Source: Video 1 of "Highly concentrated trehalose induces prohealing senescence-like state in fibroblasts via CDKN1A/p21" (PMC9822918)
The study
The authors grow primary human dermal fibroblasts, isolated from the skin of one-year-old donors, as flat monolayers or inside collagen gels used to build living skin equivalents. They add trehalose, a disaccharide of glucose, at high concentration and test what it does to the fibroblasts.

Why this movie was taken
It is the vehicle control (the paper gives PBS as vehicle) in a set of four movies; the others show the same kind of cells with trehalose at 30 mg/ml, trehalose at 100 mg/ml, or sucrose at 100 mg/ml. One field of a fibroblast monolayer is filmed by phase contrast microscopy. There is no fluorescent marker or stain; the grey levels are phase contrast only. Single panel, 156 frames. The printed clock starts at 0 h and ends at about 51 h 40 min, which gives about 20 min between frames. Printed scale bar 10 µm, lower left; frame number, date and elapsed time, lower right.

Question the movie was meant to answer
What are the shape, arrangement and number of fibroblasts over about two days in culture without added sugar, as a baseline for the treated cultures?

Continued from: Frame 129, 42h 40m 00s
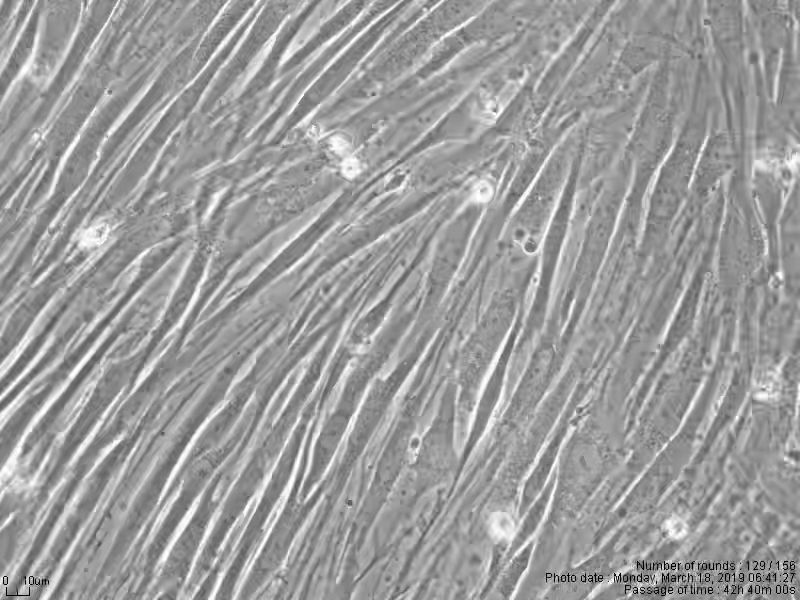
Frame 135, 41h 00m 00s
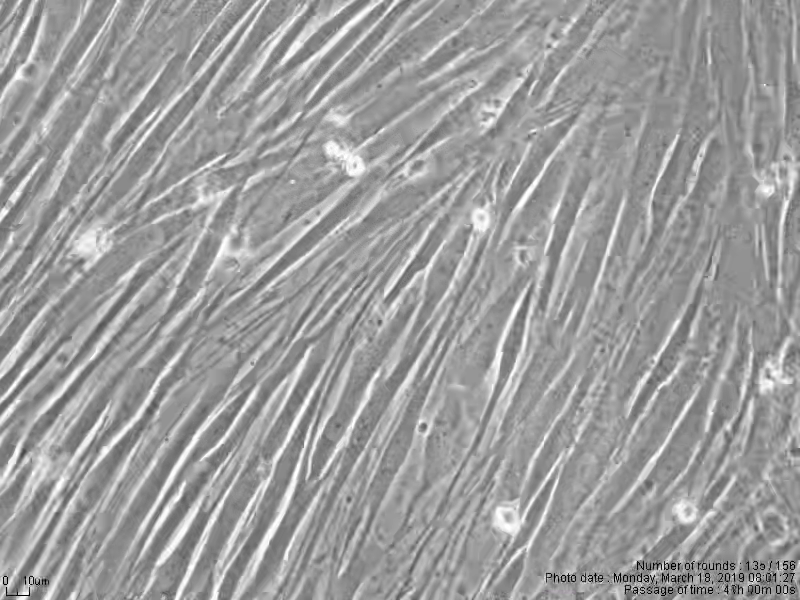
The sheet stays tightly aligned, and what may be a new local collapse begins just left of the central streams. A bent spindle there keeps its smooth edge for most of the interval, then within the last 20 minutes two rough, bright patches lie along its site. This resembles the earlier blebbing before death, but with only one view so far, blebbing daughters after a missed mitosis remain possible.

The two fragment lobes near the fan's focus stay compact for another two hours, as do the left and bottom bodies. That persistence strengthens the death or debris reading.

Living cells still move. In the central stream, a dark spindle, probably a cell body, slides toward the focus while granules at its lower end fall behind and disperse, consistent with crawling past loosely held debris. Nearby, an angular space shortens to a narrow lens, probably as neighbours slide together. I see no clear mitosis. Frame spacing puts the true time near 44 h 40 min.

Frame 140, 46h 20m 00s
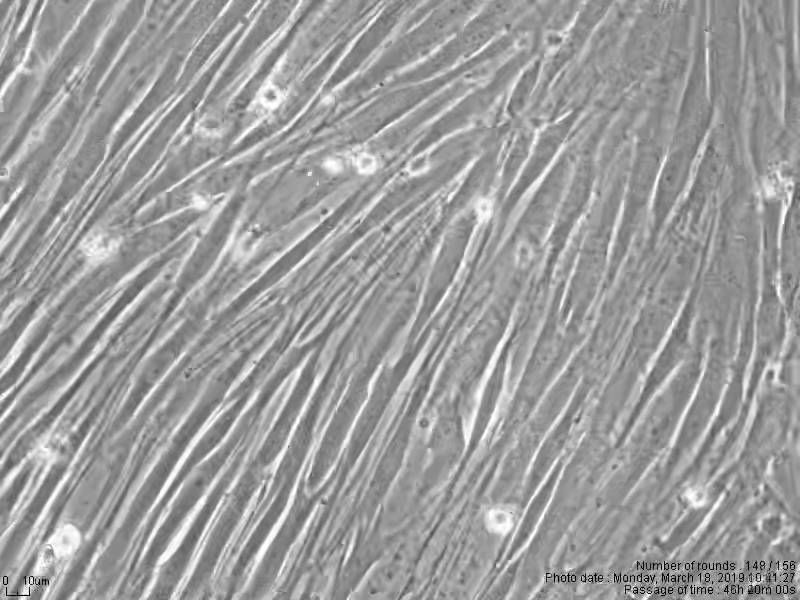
Two more aligned fibroblasts collapse in the same order, so local death seems to continue. A spindle in the upper-left stream becomes a rough, blebbing strand about 40 minutes in, thickens, then condenses into a round body by 80 minutes. Another in the lower-left stream goes from rough strand to round body within 20 minutes, with a smooth strip beside it that may be vacated substrate or a flat cell. Blebbing before rounding fits apoptotic contraction better than orderly mitotic rounding, but both bodies are recent enough that mitosis is not excluded.

The two rough patches left of the central streams condense within 20 minutes and never respread, favouring death over blebbing daughters. Right-edge granular material mostly disappears, probably by dispersing or detaching.

Neighbours keep the sheet aligned. The central "narrow lens" lengthens and shifts along the stream with bright, tapered edges, so it is more likely a thick spindle cell than the closing space I described.

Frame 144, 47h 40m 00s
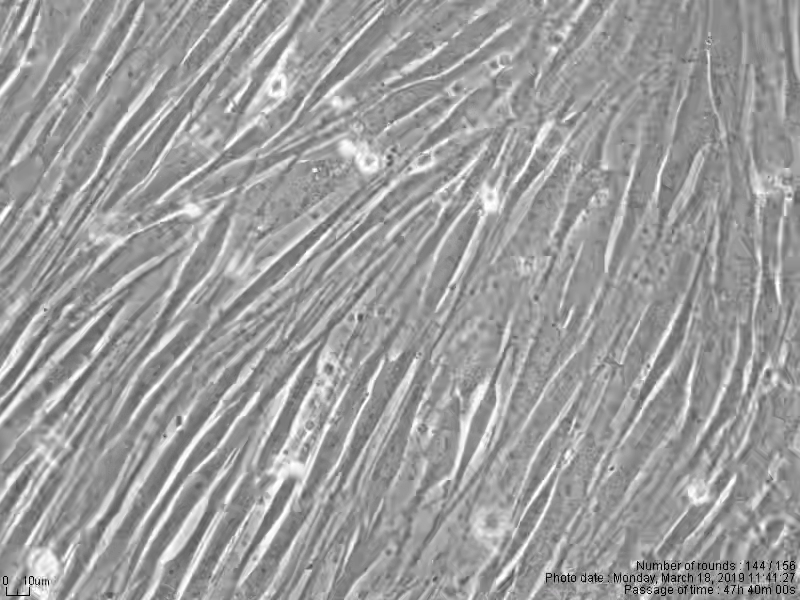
Another aligned fibroblast appears to be collapsing in place, adding to the run of local deaths. A slender spindle in the stream left of centre shows only slight edge roughness at 46 h 40 min. Twenty minutes later a rough, granular strand lies along much of its length, and by 47 h 20 min the lower end has gathered into a bright clump while small vesicle-like bodies remain above it. Blebbing along a stretched cell before it compacts again fits apoptotic contraction better than mitotic rounding, though rupture or debris caught between cells remains possible.

The upper-left body stays compact, strengthening the death reading there. The lower-left body slides along the stream, and the smooth strip beside it narrows until slender neighbours cover it, probably by sliding in. The bottom body loses its sharp bright rim within about 20 minutes; lysis, lifting out of focus or partial respreading could explain this. Streams hold their direction, and I see no clear mitosis.

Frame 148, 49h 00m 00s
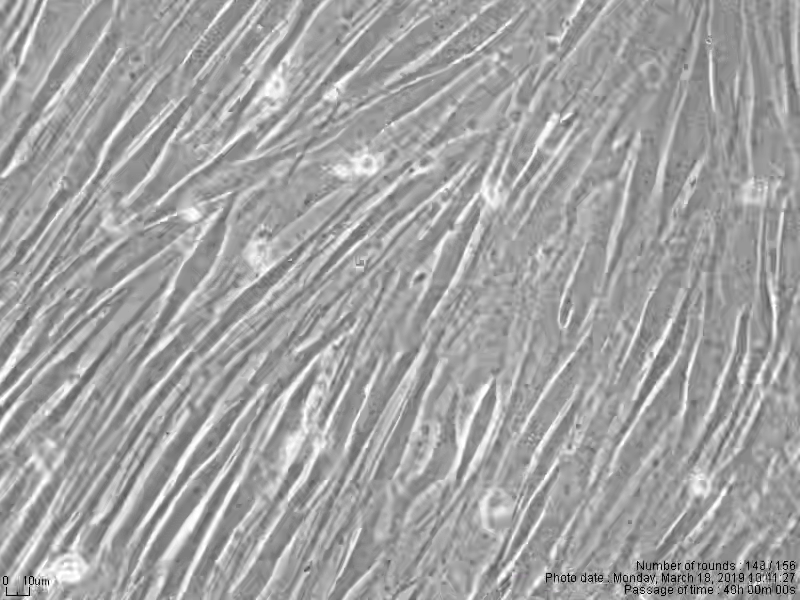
The collapse left of centre has stalled before compacting. The blebbing fibroblast's remains stay a rough, beaded strand for another 80 minutes, and the bright clump at its lower end grows more diffuse, whereas earlier collapses rounded within 20 to 40 minutes. Incomplete contraction or debris wedged between neighbours could explain this. Near the fan's focus, the paired lobes hold their shape until the last 20 minutes, when the upper one becomes a rough patch beside the surviving round body, probably through further fragmentation.

The bottom body regains a sharp partial rim, so its earlier dimming was more likely a focus change than lysis or respreading. The body in the lower-left corner, still round, shifts along the sheet, as expected if it is loosely attached.

Living fibroblasts keep their streams and mostly change length and thickness. Right of centre, one process ends in a closed, rounded loop, probably a retracting tip. A granular, rough-edged form beside the central lens may be another early collapse, though a flat cell is possible. I see no clear mitosis.

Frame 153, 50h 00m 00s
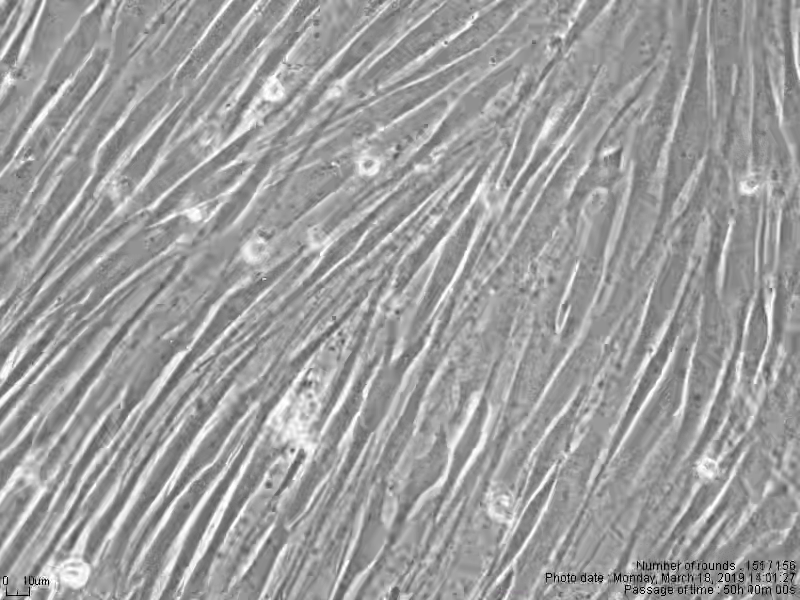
A fibroblast below the left body completes the clearest division of the later hours, so this tightly packed control sheet still contains cycling cells after two days. Its spindle shortens and thickens by 49 h 20 min, then rounds with a dark interior, perhaps condensed chromosomes. Twenty minutes later two dark, smooth-edged cells lie end to end along the stream. By 50 h 20 min they have merged into the aligned sheet, as expected if daughters rebuild adhesions and elongate under contact guidance. The smooth outline and rapid flattening contrast with the blebbing bodies nearby, which stay compact.

The collapse left of centre was not permanently stalled: its strand gathers into a broad, granular mass, favouring continued breakdown. Near the fan's focus, a round body appears beside the remaining lobe and drifts down the stream, probably a loosely held fragment. Beside the central lens, the granular form is replaced by smooth-edged spindles, which weakens my early-collapse reading. The frame spacing puts this view near 50 h 40 min.

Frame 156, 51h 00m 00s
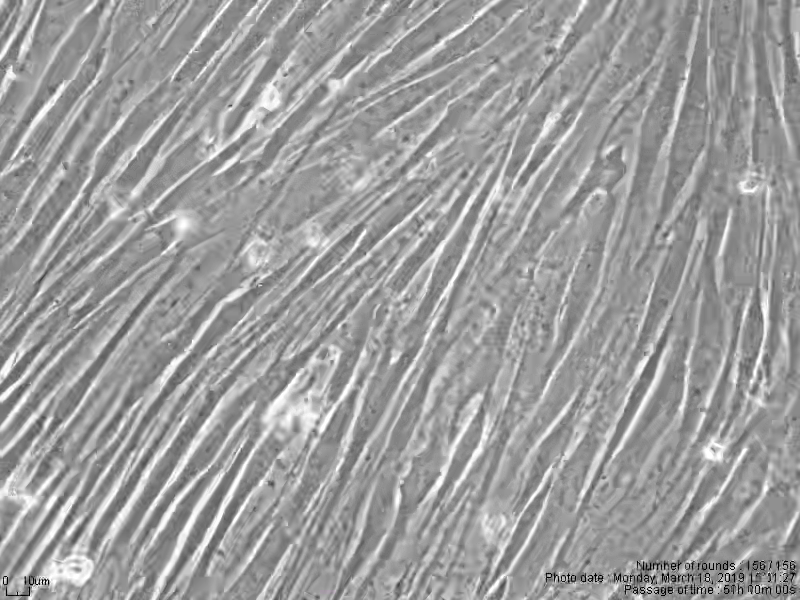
The fibroblasts end the control as a living, tightly aligned sheet, with cell remains still breaking up on top and no new division visible in this last hour. The round body near the fan's focus stays sharp until the last 20 minutes, then is replaced by a faint granular patch, so it has probably burst, fragmented or lifted off. The mass left of centre remains broad and never respreads, favouring breakdown over recovery. The bottom body dims again, but it regained its rim after an earlier dimming, so this is not proof of lysis.

Living cells make only small adjustments: a looped process right of centre narrows to a thin line, probably by retraction, while a nearby angular gap widens slightly.

Over two days, this baseline shows stronger alignment, slimmer cells, division that is frequent on the first day and rare after about 35 h, and death-like collapses that mostly come after that. Cells were not counted, so net growth remains unmeasured, and without the sugar-treated cultures none of this isolates a trehalose effect. Frame spacing puts the end at about 51 h 40 min.

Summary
Dermal fibroblasts grip the substrate through adhesions, pull with actomyosin and crawl, while contact with neighbours guides their direction. At the start, broad polygons and spindles form a nearly confluent sheet with open gaps. During the first day, cells slide and extend into these spaces, and gaps reopen when a flat cell rounds up to divide. By about 20 h the large gaps are gone. Slender cells run in tight streams fanning from an upper-right focus, probably an orientation defect, which has weakened or moved out of the field by about 33 h.

Division slows as the sheet packs. Scanning every frame by eye gives about 20 division-like roundings before 17 h, about 10 from then to 35 h, and one clear division afterwards, at about 49 h 20 min to 50 h 20 min. Several run from a rounded cell, some with a plate-like bar, through paired lobes to two cells that flatten within an hour. Death-like collapses take the opposite course: isolated cases at about 17 to 19 h and 24 h, a first cluster at about 36 h, and more from 40 h, when spindles bleb along their length and condense or fragment without respreading. At the end the sheet is alive and strongly aligned, with remains on top.

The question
The movie answers the question partly. Shape and arrangement are clear: broad cells with mixed orientations and open gaps become slender, closely packed, stream-aligned spindles. The agreement between local cell axes across the field (1 is perfect) rises from about 0.5 at 0 h to 0.8 at 26 h and 0.9 from 33 h, then stays there.

Number is not settled. Divisions add cells and apparent deaths remove them, but overlap, blurred borders and movement across the field edges prevent a reliable count. Early divisions outnumber early deaths, so number probably rose on the first day; after about 36 h visible collapses outnumber visible divisions. Bright compact bodies rise from about 8 near 35 h to about 30 at the end, though some are fragments or debris. One control field cannot show any trehalose effect.

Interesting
1. *Collapse along the cell axis.* Several spindles bleb before compacting, but over different times. In mouse fibroblasts, caspase cleavage of ROCK1 is needed for forceful apoptotic contraction and blebbing (PMC8087448), so apoptosis with variable contraction or adhesion release is plausible here. I am moderately confident of death, less of apoptosis. A caspase-3/7 reporter with a membrane-impermeant DNA dye would separate apoptosis from primary rupture; caspase or ROCK inhibition would test the mechanism.

2. *Death near a former orientation defect.* The cluster at about 40 h lies roughly 60 to 100 µm from where the fan's focus was last sharp, at about 25 h. In epithelia, some defects carry compressive stress and correlate with extrusion (PMC10112887). A similar link here is weak, because cells around the old focus had largely realigned by 40 h and deaths also occur elsewhere. Mapping nuclei, cell orientation and caspase activity over many fields, with patterned defects, would test it.

3. *Division fades as death rises.* Human dermal fibroblasts can be driven into quiescence by high density (PMC10911272), which fits the slowing division, but that does not explain the late deaths. Nutrient depletion or imaging stress could produce both. I am fairly confident of the trend and not of its cause. Labelled nuclei and a FUCCI cell-cycle reporter would measure gains and losses, while varying density, medium renewal and light exposure would separate the causes.

